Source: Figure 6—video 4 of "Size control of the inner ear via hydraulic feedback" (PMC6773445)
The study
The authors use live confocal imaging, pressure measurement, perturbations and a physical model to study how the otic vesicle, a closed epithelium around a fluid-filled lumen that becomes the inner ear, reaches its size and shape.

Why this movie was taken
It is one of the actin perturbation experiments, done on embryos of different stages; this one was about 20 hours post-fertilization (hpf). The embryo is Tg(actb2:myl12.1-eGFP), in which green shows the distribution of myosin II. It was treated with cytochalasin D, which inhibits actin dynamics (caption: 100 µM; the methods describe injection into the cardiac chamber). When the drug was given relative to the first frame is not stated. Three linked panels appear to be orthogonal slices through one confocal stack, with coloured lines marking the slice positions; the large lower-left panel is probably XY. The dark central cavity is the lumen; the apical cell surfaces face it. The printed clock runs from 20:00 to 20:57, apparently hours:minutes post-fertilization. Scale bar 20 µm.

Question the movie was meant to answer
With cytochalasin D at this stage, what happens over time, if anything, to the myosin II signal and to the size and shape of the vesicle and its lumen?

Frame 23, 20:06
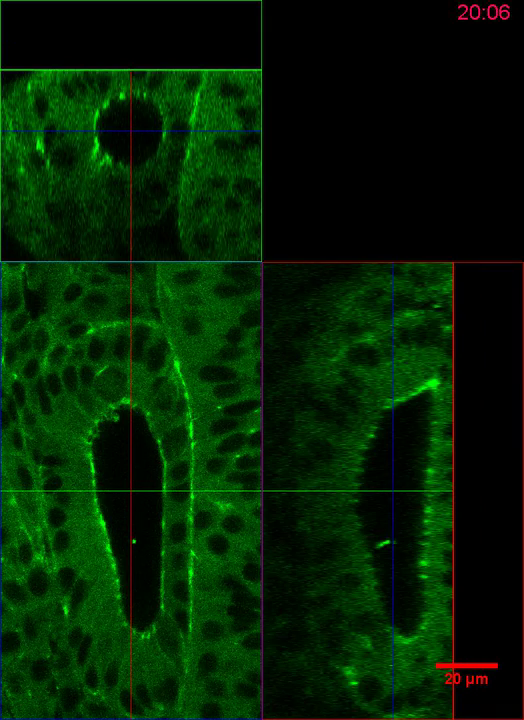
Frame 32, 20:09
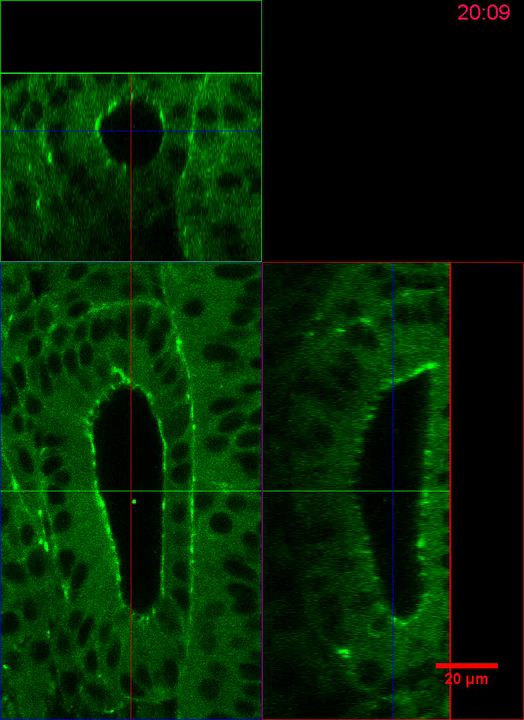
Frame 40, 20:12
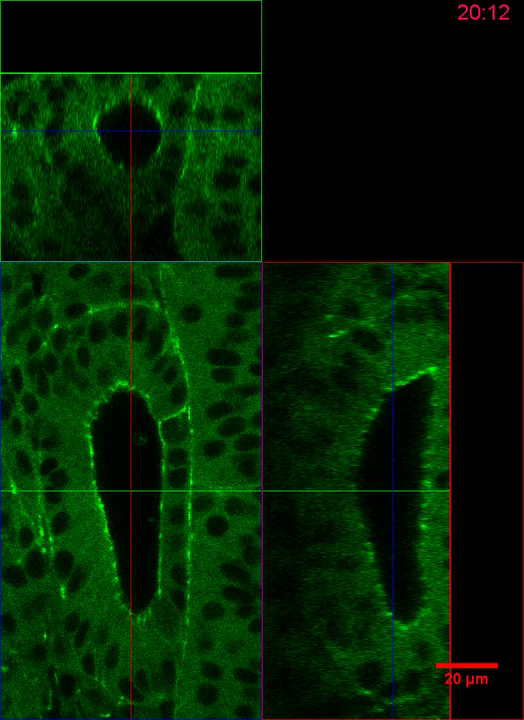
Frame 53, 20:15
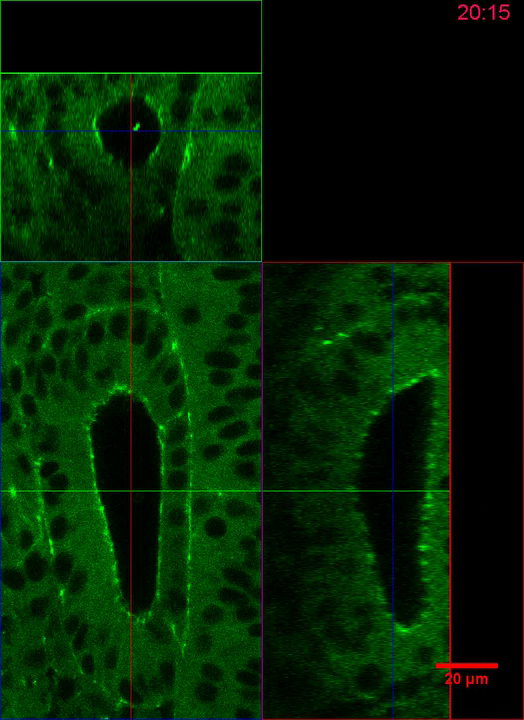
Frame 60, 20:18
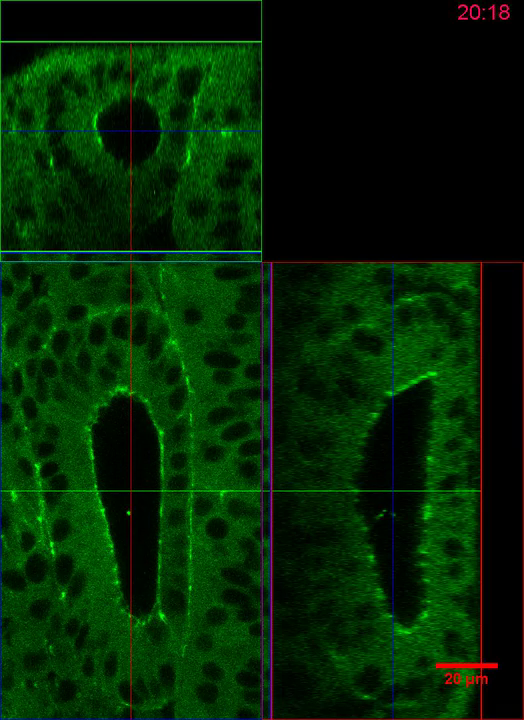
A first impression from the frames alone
Basal myosin II fades while apical myosin II persists. The frames show the hindbrain-facing basal line at its sharpest around 20:06, then thinning to faint dots by 20:54. The arc around the broad pole fades as well, while apical beads and the polar strip remain. Earlier notes estimate that the basal excess over cytoplasm fell by about 60%, while apical dimming of about 20-25% matched the cytoplasm. Uniform bleaching should scale both surfaces alike, so it does not easily explain the difference. Inference: basal cortical actin may turn over faster and fail to rebuild when filament growth is capped, or the drug may reach basal surfaces first from the circulation. The caption for the treated 25 hpf vesicle reports strong apical loss, so the surface most affected may depend on stage or dose. Caveats: the stack was re-centred between 20:15 and 20:18, and a basal streak remained visible in cross-section at 20:42.

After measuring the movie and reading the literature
Drug-treated ear loses basal more than apical myosin
In one 20-hour zebrafish ear vesicle given an actin-blocking drug, the contractile protein myosin II fades by half or more on the outer (basal) face and in fibres nearby, while the inner (apical) face changes much less; the cause is untested, and the one older treated ear shows a different pattern.

What cannot be tested comes first: there is one treated embryo at this stage, no vehicle control, no injection time and no second reporter. The pattern is measured; its cause is not.

A closed epithelium has two contractile faces. The paper follows the inner, apical one and says this 20 hpf vesicle dramatically loses apical myosin II. In the pixels, the larger loss is on the outer, basal face. The line against the hindbrain falls from 1.0-1.3 tissue units to 0.47, and the basal arc around the broad pole from 0.55 to 0.17: 2 of 2 basal sites. A simpler tracer agrees (1.31 to 0.48). At 2 of 3 apical sites, medial and polar, start and end are similar. The third, lateral, falls by 35%, in partial agreement with the caption. After 20:18 medial apical also declines by about a third against about 40% for basal, so the contrast owes much to the earlier part, when sections are less well registered. Tissue dims only about 20% and is already divided out. Sections match well from 20:15 on, when basal roughly halves. The cross-section gives only weak, late support.

The fading is not confined to the ear's basal face: bright fibres lateral to the vesicle fade too (1.46 to 0.55). That favours a general loss of non-apical cortical myosin, with the apical pool more resistant.

Other movies complicate the first reader's turnover idea. In the untreated embryo the hindbrain line is weak and flat, 0.24-0.45 at 10 of 10 sampled times, so the treated line starts about three times brighter and falls to near normal. In the one treated 25 hpf vesicle, basal signal rises at both sites (0.16 to about 0.8; 0.64 to about 1.5). A raised basal state that then decays would fit (about 40%). But the pole arc starts no brighter than untreated and ends dimmer, which fits direct drug loss instead (about 35%), and the 25 hpf section is unstable, so its rise is a lead rather than a control.

The boundary line combines otic and hindbrain basal cortices. No passage, plot or supplement examined reports basal myosin. The nearest opened relatives are fly furrow basal depletion and labile basal foci in zebrafish retina. Ten title-and-abstract searches found no match, which is limited evidence. Vehicle-injected embryos imaged from injection onward, with a membrane reference and several embryos per stage, would decide.

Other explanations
1. Faster basal turnover (first reader): this is (b), about 35%; needs FRAP, not possible here.
2. Drug reaches basal faces first from the circulation: fits the fading fibres and intracardiac delivery. Against: at 25 hpf, same route by Methods, lateral apical falls and basal does not. A possible contributor to (b).
3. Uniform bleaching or display scaling: the measure is divided by tissue, yet falls 53-63% against 20% dimming. Bleaching of a slowly exchanging basal pool is not excluded. About 5%.
4. Section drift or tilt: about 15%. For: weak early registration, oblique boundary, late and noisy XZ loss. Against: basal roughly halves across 20:15-20:54 while sections correlate at 0.96-0.99.
5. Normal development: the untreated line is flat over hours; about 3%.
6. Declining embryo health: not excluded. Nuclei look rounder but the measure is too noisy. It could underlie (a) or (b).

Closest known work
Nearest opened: PMC6773445 (source): same movie, reports apical loss and failed growth; left as new is that the larger loss is basal.
PMC6276876 (passages read): fly ventral furrow; basal myosin II falls 5-fold in mesoderm while apical accumulates. Same: the two pools diverge. Differs: normal development, no drug.
PMC5110244 (passages read): zebrafish retina; basal myosin foci last about 4 min and blebbistatin stabilises them to 21.5 min. Same: labile basal pool. Differs: eye, other drug, no apical comparison in the passages read.
PMC4759631, PMC5865161, PMC6262868 (abstracts only): separately regulated basal myosin in fly follicle cells; basal constriction at the zebrafish midbrain-hindbrain boundary.
Chick otic basal actin depletion is recalled only; searches did not return it.

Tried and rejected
First segmentation failed and was rewritten. Medial cytoplasm was dropped as reference because nuclei fill it. Nuclear rounding is too noisy to claim. Single-slice XZ is a weak check. The first idea that both treated movies are phases of one basal pulse is downgraded: it holds at 1 of 2 basal sites, and the 25 hpf section is unstable. In video 3 the mid control arc is high (0.3-0.76), medial apical goes up then down (0.09, 0.34, 0.08) and lateral apical intervals overlap (1.23 [0.97-1.47] to 0.82 [0.61-1.04]), so its apical loss is by measurement modest. Untreated rows with a bilobed lumen and main frame 190 onward (20:57) were excluded.

